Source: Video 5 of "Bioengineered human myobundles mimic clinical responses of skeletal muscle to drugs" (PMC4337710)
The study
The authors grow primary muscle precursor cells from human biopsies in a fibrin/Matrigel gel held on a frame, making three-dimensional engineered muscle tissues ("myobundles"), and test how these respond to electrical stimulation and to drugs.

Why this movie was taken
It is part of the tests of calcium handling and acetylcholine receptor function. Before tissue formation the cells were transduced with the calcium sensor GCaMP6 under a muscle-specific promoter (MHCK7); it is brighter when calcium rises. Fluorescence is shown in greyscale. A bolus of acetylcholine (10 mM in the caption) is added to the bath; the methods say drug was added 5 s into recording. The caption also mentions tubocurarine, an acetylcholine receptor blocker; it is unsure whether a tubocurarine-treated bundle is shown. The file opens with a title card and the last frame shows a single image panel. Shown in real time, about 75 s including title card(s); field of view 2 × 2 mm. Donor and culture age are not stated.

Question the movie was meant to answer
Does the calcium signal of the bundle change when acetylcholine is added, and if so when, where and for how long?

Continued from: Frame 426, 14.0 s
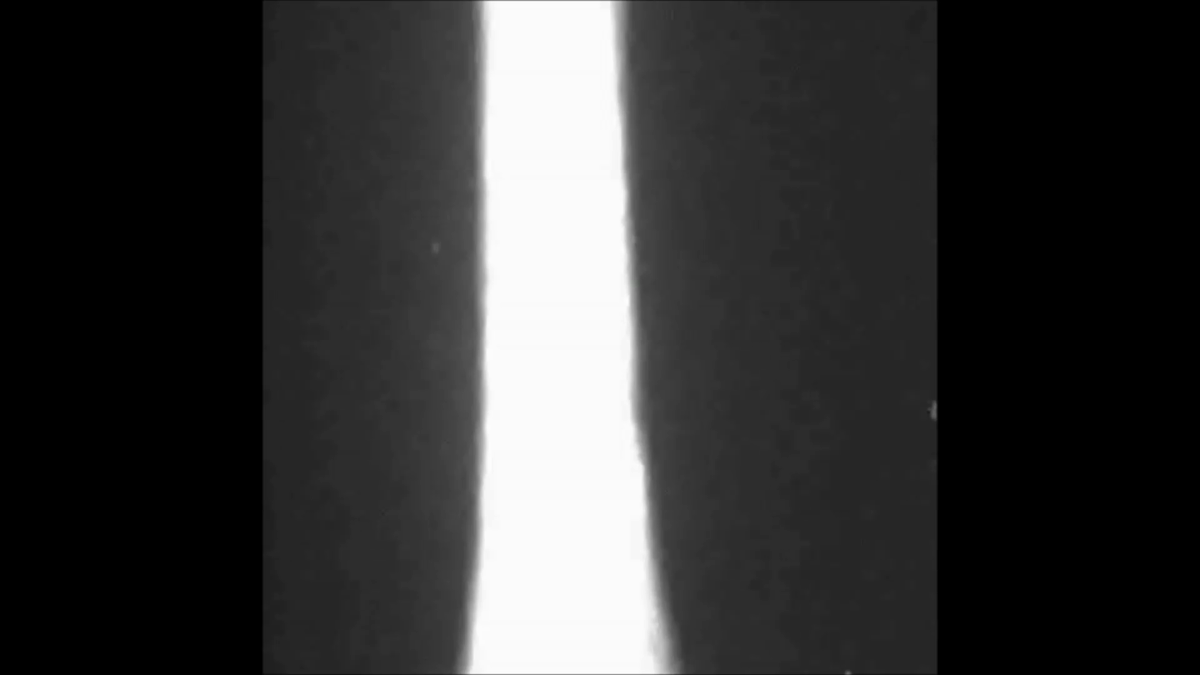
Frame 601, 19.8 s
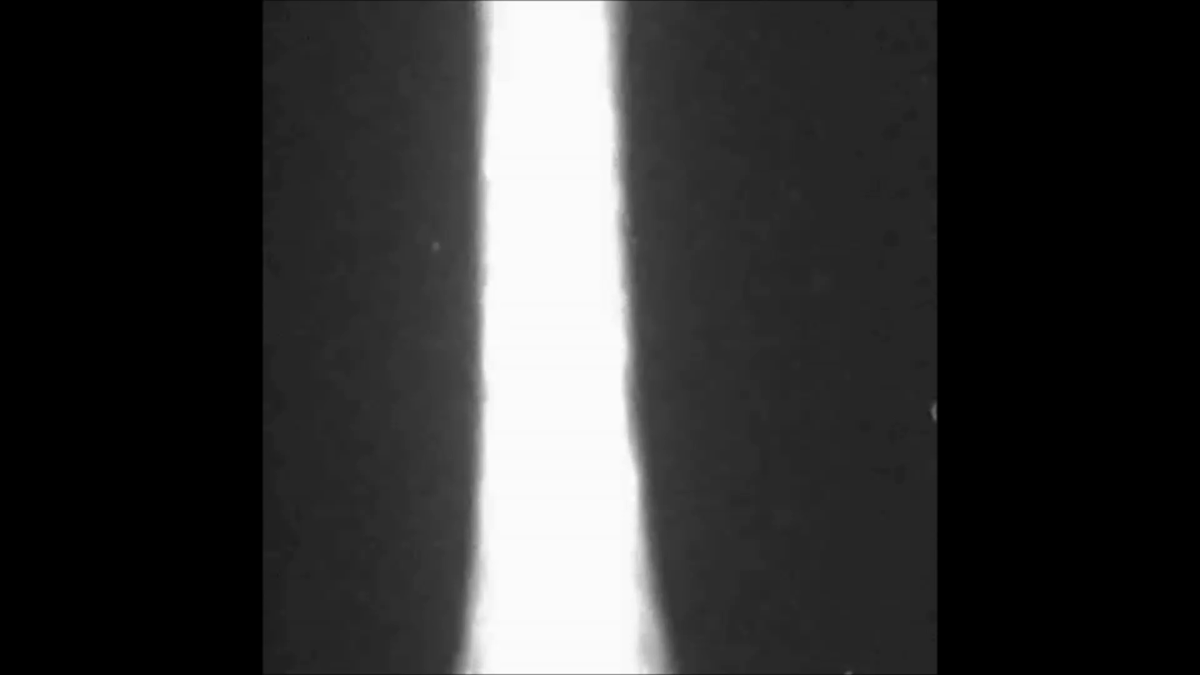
The muscle's calcium is probably starting to fall slowly, about 6 to 12 s after the first myotubes responded. GCaMP6 still clips through most of the core, but from about 16 to 17 s the margins drop below the ceiling, most clearly toward both ends, and the glow beside the bundle, unchanged earlier, now weakens slightly.

Margins may show the fall first because thinner tissue adds up less light and leaves the clipped range sooner. Cells there may also have met the drug earlier, but the late-responding wide end dims too, which weakens that idea.

The whole bundle meanwhile bows further sideways, to about 25 to 40 µm from its resting line, and levels off at about 17 to 20 s; both flanks move the same way and a speck in the bath does not. A slow displacement that builds over seconds while calcium is high probably reflects sustained contraction pulling unevenly on the anchors, more than the brief push of an added bolus. Because both flanks move together, it does not account for the dimming of both margins.

SERCA removal now probably exceeds release. Receptor desensitisation, sodium channel inactivation, partial store depletion or acetylcholine breakdown could each reduce the drive; bleaching could contribute to the dimming.

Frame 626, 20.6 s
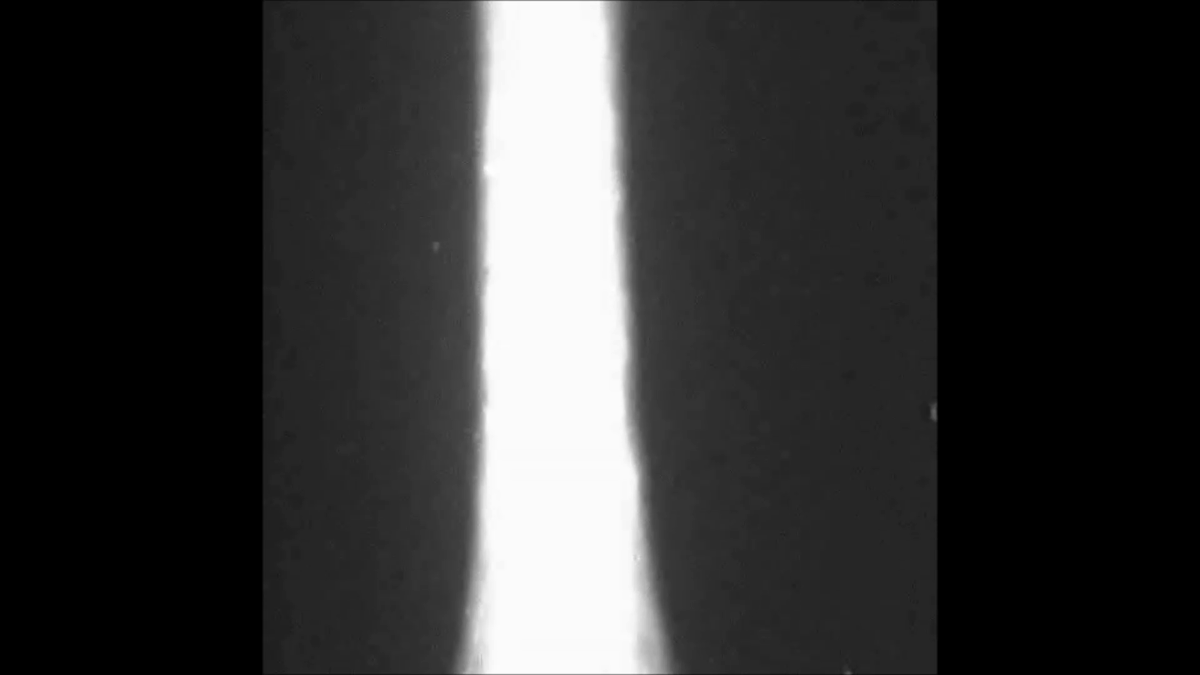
The muscle still holds its calcium high about 12 to 13 s after the first myotubes responded, with only a slight fall over this 0.8 s. GCaMP6 remains at or near the display's ceiling through the core, while the margins that had dropped below it at the wide end fade by a few per cent. A faint dimming of the core between 20.2 and 20.5 s has block-shaped edges and then reverses, so it is again probably compression rather than a calcium oscillation.

This slowness suggests that the drive is waning rather than switched off. In the study's own recording of an electrically stimulated bundle, most of the signal above rest is gone within about a second after 10 Hz stimulation ends. If release had stopped abruptly in all cells here, SERCA should have dimmed the unclipped margins plainly. Some depolarisation or release therefore probably persists. The bundle stays in its displaced position, so no new twitch or sudden relaxation is visible.

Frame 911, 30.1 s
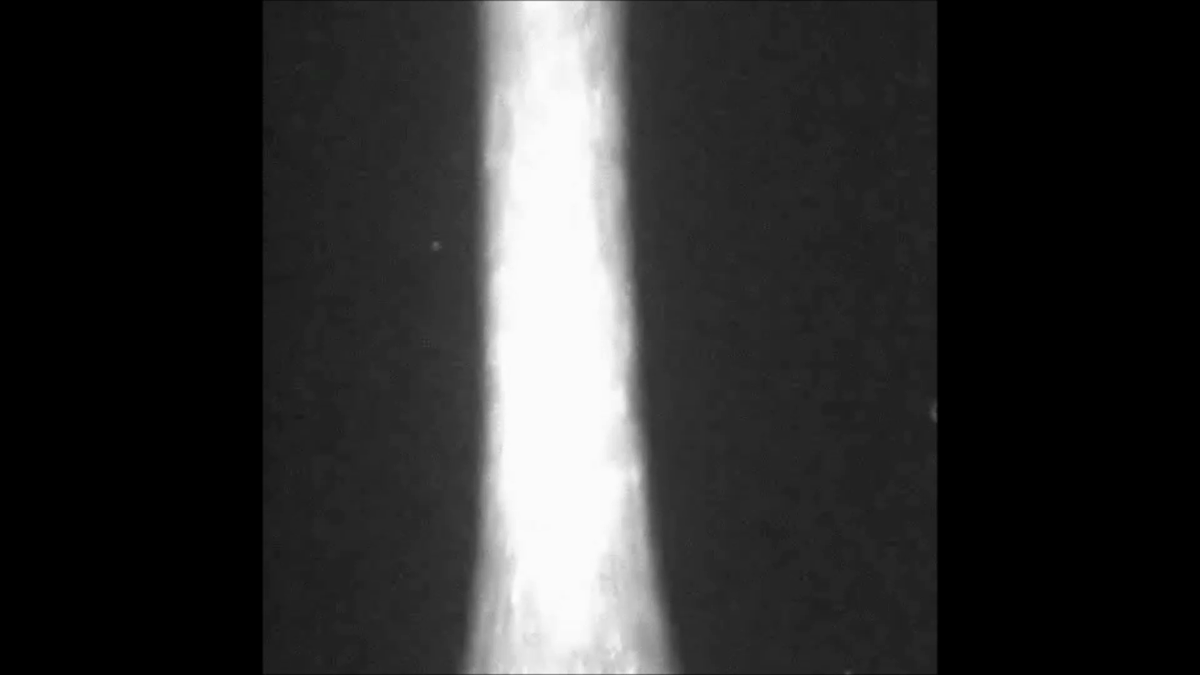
The muscle is now clearly recovering, about 22 s after its first myotubes responded: calcium is falling, though still well above rest. GCaMP6 drops progressively from about 23 s, first in the margins and both ends, then further inward, while the middle of the core remains clipped. Lengthwise streaks reappear where clipping ends, suggesting that neighbouring myotubes differ in calcium, sensor content or depth.

The middle leaves the ceiling last largely because it was brightest before the drug. The unclipped narrow end is still at about twice its resting signal, so the order of unclipping does not show that the middle responded more strongly or for longer.

The bundle drifts back by roughly 10 µm toward its resting line as calcium falls, which fits slowly relaxing tension and cannot account for the dimming. The decline is hard to explain by the onset of receptor desensitisation alone: in a human muscle cell line, 1 mM acetylcholine desensitised about 93% of the receptor current within 3 s (PMC6767687). A small residual current, agonist still penetrating the tissue, or depolarised membranes that repolarise slowly could sustain a fading drive while SERCA refills the stores. Some bleaching may contribute.

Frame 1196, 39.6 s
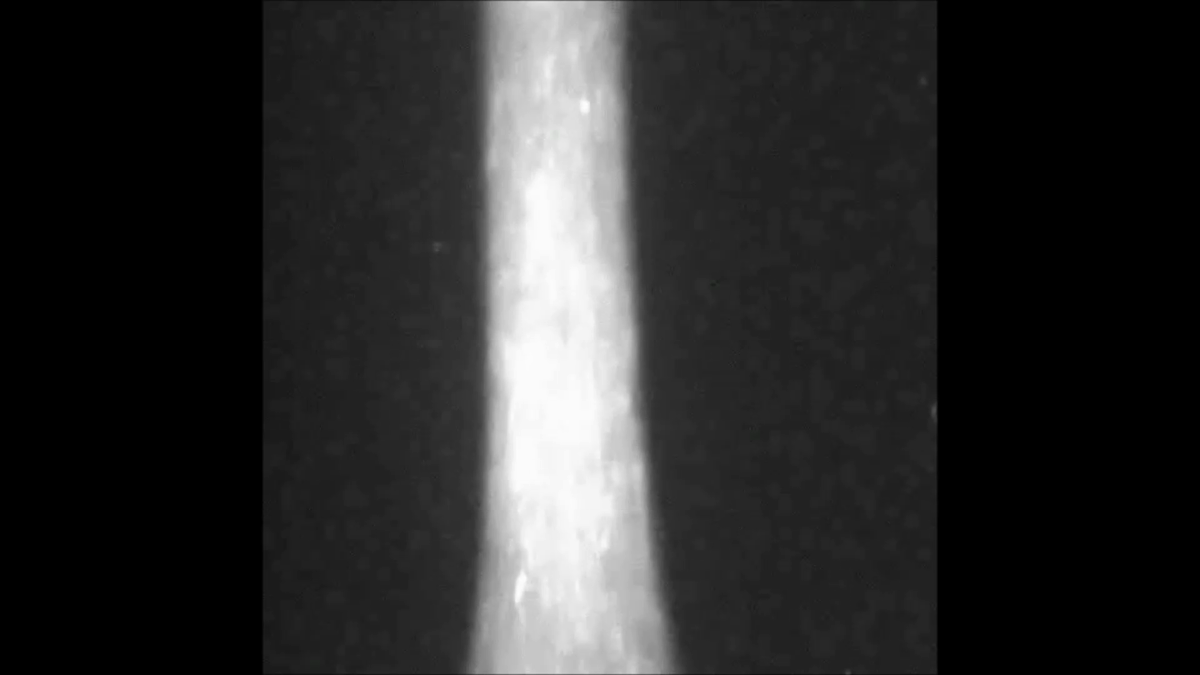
The muscle's recovery now reaches its core, about 31 s after the first response, although calcium probably remains above rest. GCaMP6 leaves the display's ceiling progressively, first through the core toward the narrow end, then in streaks and patches through the middle. The brightest tissue left lies between the middle and the wide end. The fall is gradual, with no shared second rise, so the myotubes do not visibly fire again together.

Electrically stimulated bundles in the same study lose most of their signal within about a second once stimulation stops, so slow SERCA clearance is an unlikely cause and the decline probably tracks a fading drive. What fades is uncertain: receptors exposed to millimolar acetylcholine desensitise within seconds in a human muscle cell line (PMC6767687), so a residual receptor current, slow repolarisation or partial store depletion may set this pace. Breakdown of acetylcholine seems less likely if 10 mM is the bath concentration.

A small spot near the narrow end and a short lengthwise streak near the wide end stay bright as their surroundings dim. Neither stood out much before the drug, so they are probably cells whose calcium rose and is cleared poorly, perhaps damaged ones. The bundle drifts a further 5 to 20 µm back toward its resting line, compatible with slow relaxation and too little to cause the dimming.

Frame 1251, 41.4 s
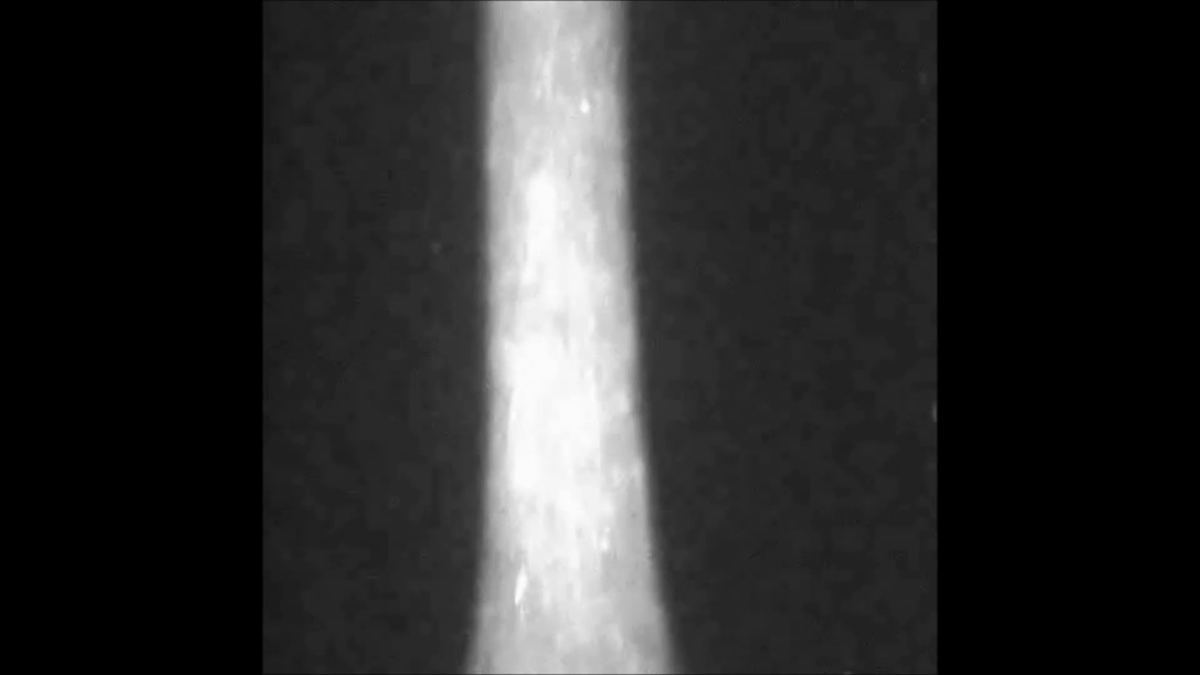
The muscle's calcium keeps falling slowly, about 33 s after its first myotubes responded, with no new release event. GCaMP6 dims slightly through the core, most visibly in streaks toward the wide end and in the darker gap between the two brightest middle regions, which now stands out a little more. The middle still holds the brightest tissue, as it did before the drug.

No long stripe goes dark abruptly. If myotubes stopped firing one by one, SERCA would probably clear each within about a second and could leave sudden dark lines, whereas a maintained depolarisation that wanes within each cell would give a smooth fade. Overlapping layers and compression could both hide single-cell drop-outs, so this does not decide between them.

The bright spot and short streak persist without flickering. They did not stand out this way before acetylcholine, so they fit cells that hold calcium high or clear it poorly better than cells firing in bursts. The outline stays in place.

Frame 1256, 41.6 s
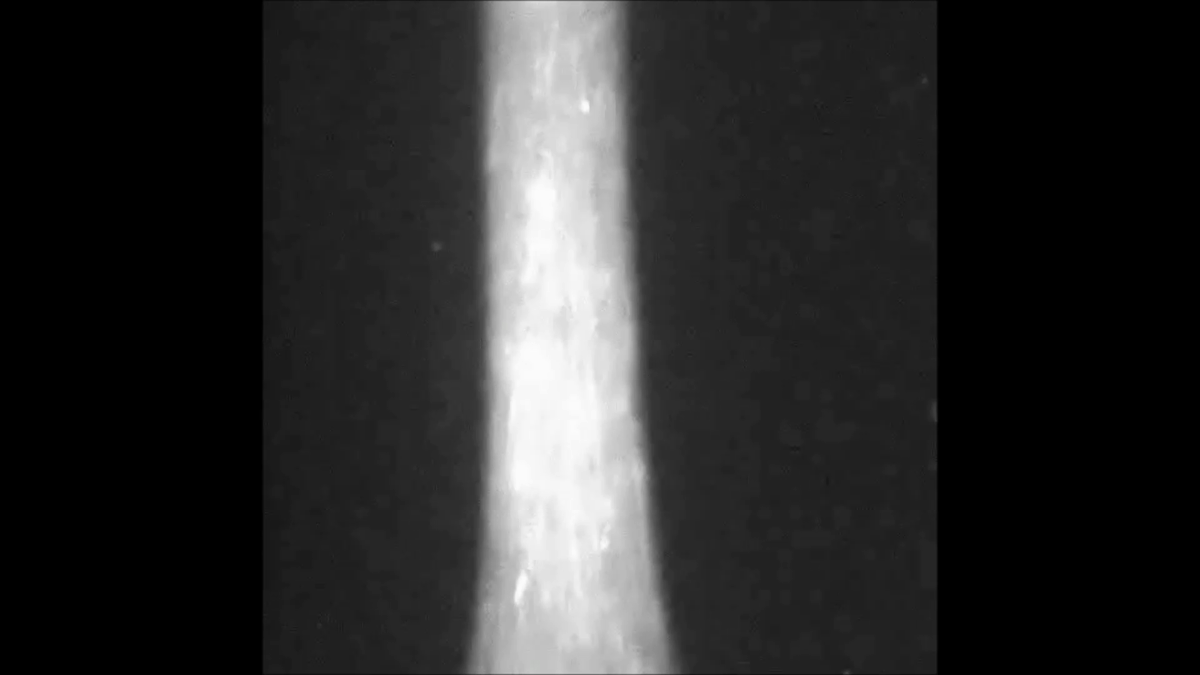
The muscle does not visibly change over this fifth of a second: its myotubes still hold calcium above the pre-drug level, about 33 s after the first response. GCaMP6 brightness in the middle and at both ends is essentially the same, and the outline stays in place. Lengthwise streaks look crisper at about 41.5 s, but specks in the empty bath sharpen at the same moment, so this is probably a compression refresh rather than myotubes firing or dropping out.

The lack of a real fall fits a drive that fades over many seconds. An abrupt, shared stop in release would probably have let SERCA produce visible dimming even in this short time: in the study's electrically stimulated bundle, about a third of the signal above rest is lost in the first quarter second after 10 Hz stimulation. Whether repeated action potentials or a maintained depolarisation sustains the calcium remains open.

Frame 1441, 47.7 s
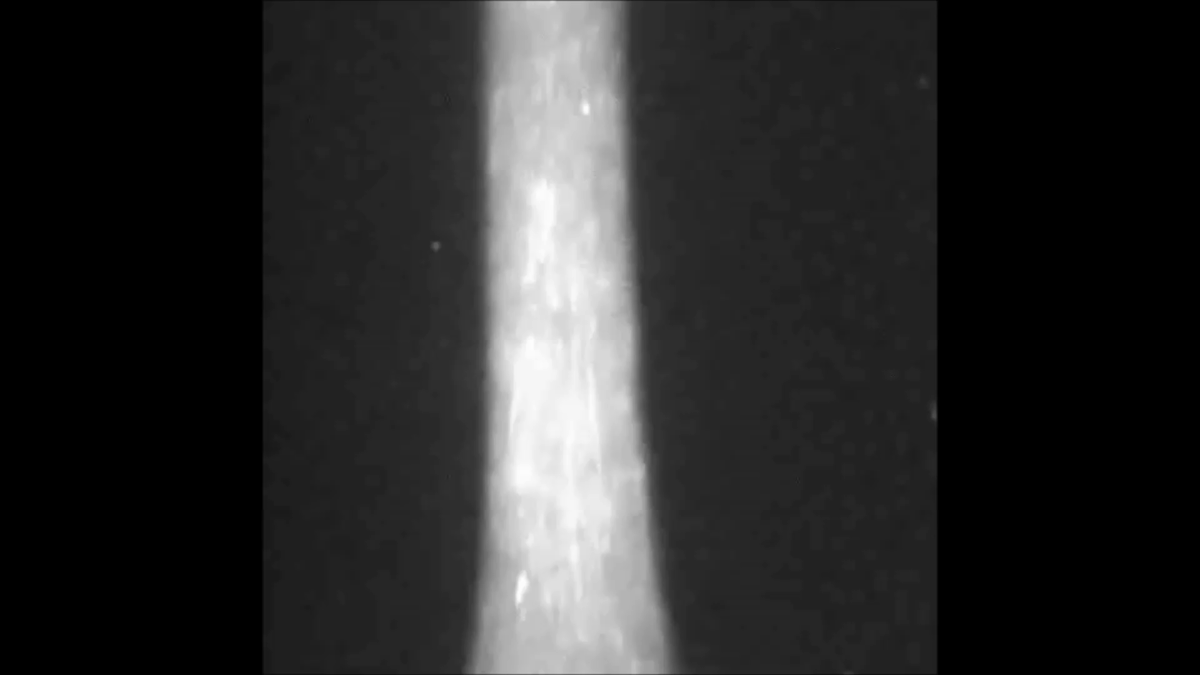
The muscle keeps recovering without a second shared response: about 39 s after its first myotubes rose, calcium is lower along the whole visible length but still above rest. GCaMP6 fades gradually from 41.6 to 47.7 s, more slowly than between 30 and 40 s. In the middle, the two bright regions shrink and break into thin lengthwise streaks, some 100 to 300 µm long, probably myotube segments emerging as the overlying glare weakens.

These streaks show that recovery is uneven between neighbouring cells, or that some hold more sensor. On the larger scale, the brighter middle mostly reflects its brighter start: relative to rest, the narrow end is still at about 1.7 to 1.8 times, the wide end at 1.4 to 1.5 times and the middle at about 1.4 to 1.6 times, with some streaks still clipped. The narrow end, which rose first, therefore has not recovered first.

The slowing decline suggests that a small drive, such as the receptor current left after desensitisation, still partly offsets SERCA. The bright spot and short streak hardly dim, so those cells may be damaged or unable to clear calcium. The outline stays nearly fixed, so movement does not explain the fall.

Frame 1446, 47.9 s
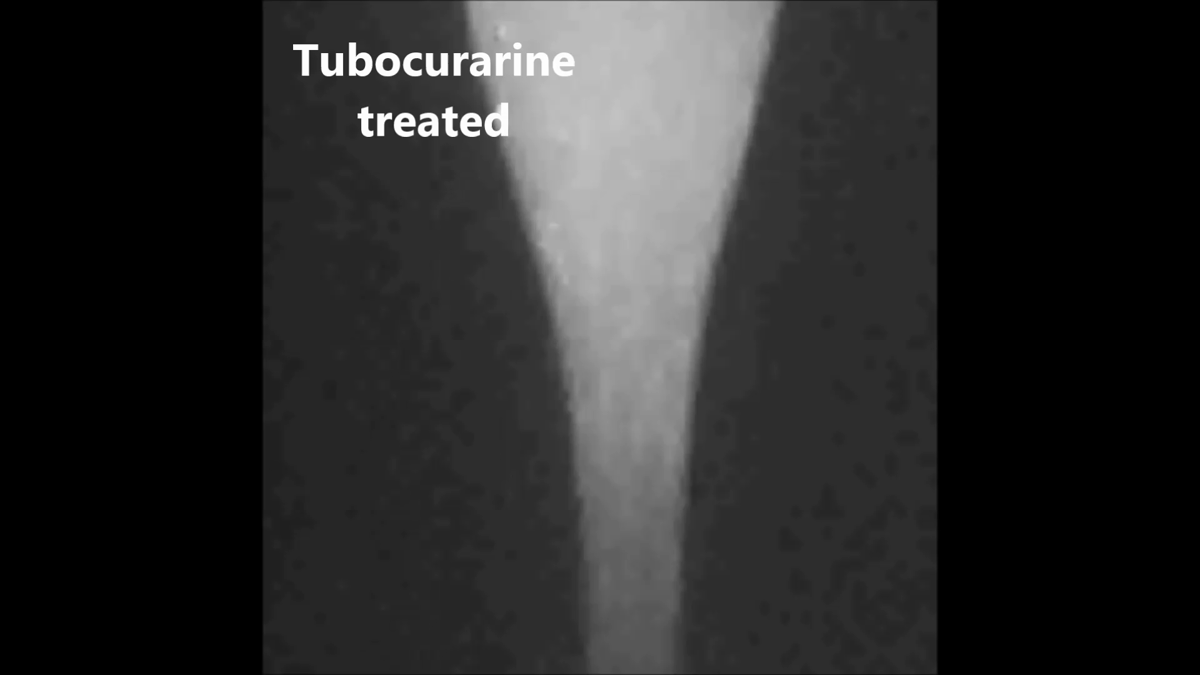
The muscle now in view is a second myobundle, labelled as treated with tubocurarine, so the sudden loss of brightness at about 47.8 s is a cut, not calcium clearance. The first muscle's return to rest was never shown. This answers my early doubt about whether a blocked bundle would appear.

These myotubes are probably at rest before acetylcholine: GCaMP6 gives a moderate, smooth signal with faint lengthwise texture and few bright streaks. It dims as the tissue tapers from roughly 0.9 to 0.3 mm, probably because thinner muscle adds up less light, though sensor content or illumination could differ.

Tubocurarine competes with acetylcholine at the nicotinic receptor. If the earlier rise needed that receptor, this bundle should stay near its present level, although 10 mM agonist might partly overcome the block. Silence would count only if these cells can still release calcium, which resting fluorescence alone cannot prove. If timed like the first recording, acetylcholine is due near 51 s.

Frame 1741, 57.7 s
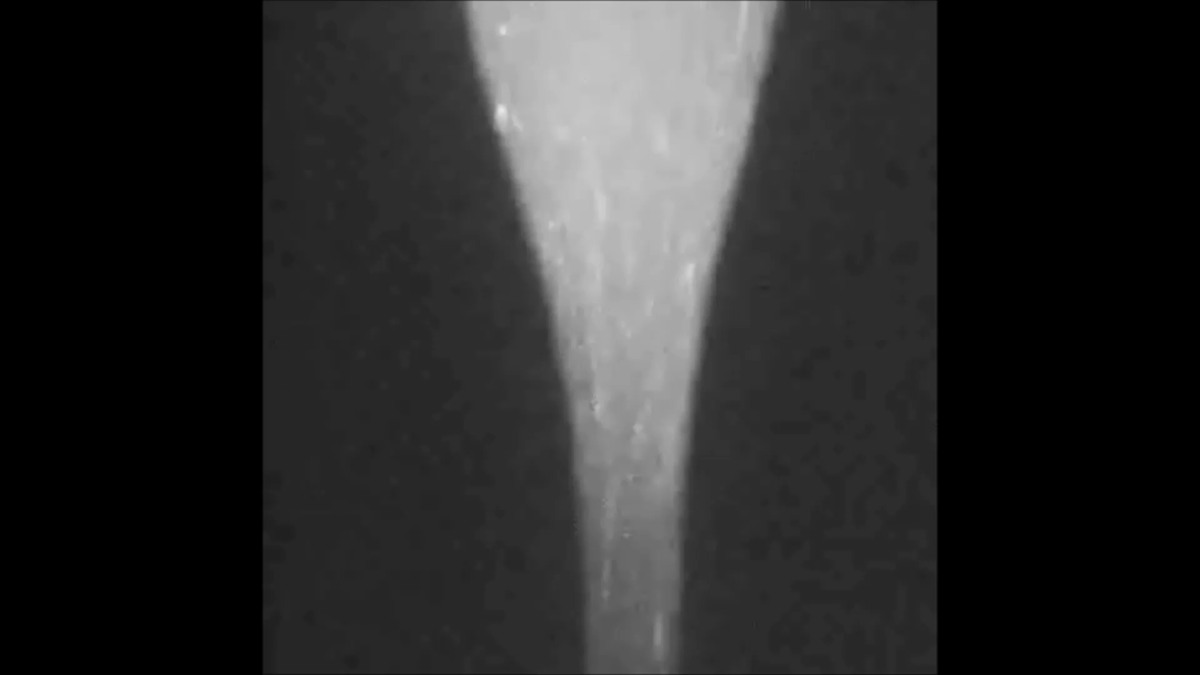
Tubocurarine strongly weakens the response but does not abolish it: after acetylcholine is marked as added at about 49.7 s, this muscle shows a small, passing calcium rise instead of the bundle-wide surge. GCaMP6 starts up about a second later and peaks near 53.5 s. At the peak the narrow part has gained about 30 to 35% over rest, the tapering region 15 to 20% and the broad tissue only 5 to 10%. By 57.7 s roughly half of that gain has gone. By the same delay the first bundle was at the display's ceiling, so that response probably depended mainly on nicotinic receptors, though these are different tissues. In cultured human myotubes too, tubocurarine sharply reduces calcium responses to a nicotinic agonist (PMC13264364).

Some myotubes stand out. By 51 s a thin line more than half a millimetre long lights up in the narrow part, then breaks up and fades by 57.7 s; from about 51.6 s short streaks brighten elsewhere. These cells can still raise calcium, partly easing my worry about an unresponsive tissue. Acetylcholine may outcompete the blocker in cells with many receptors or little tubocurarine, and perhaps reaches more of them where the tissue is thin, but disturbance from the added fluid could also trigger a few. The bright flank spot was under the earlier label, so its onset is unknown. The outline stays fixed, without the sideways bowing of the untreated bundle.

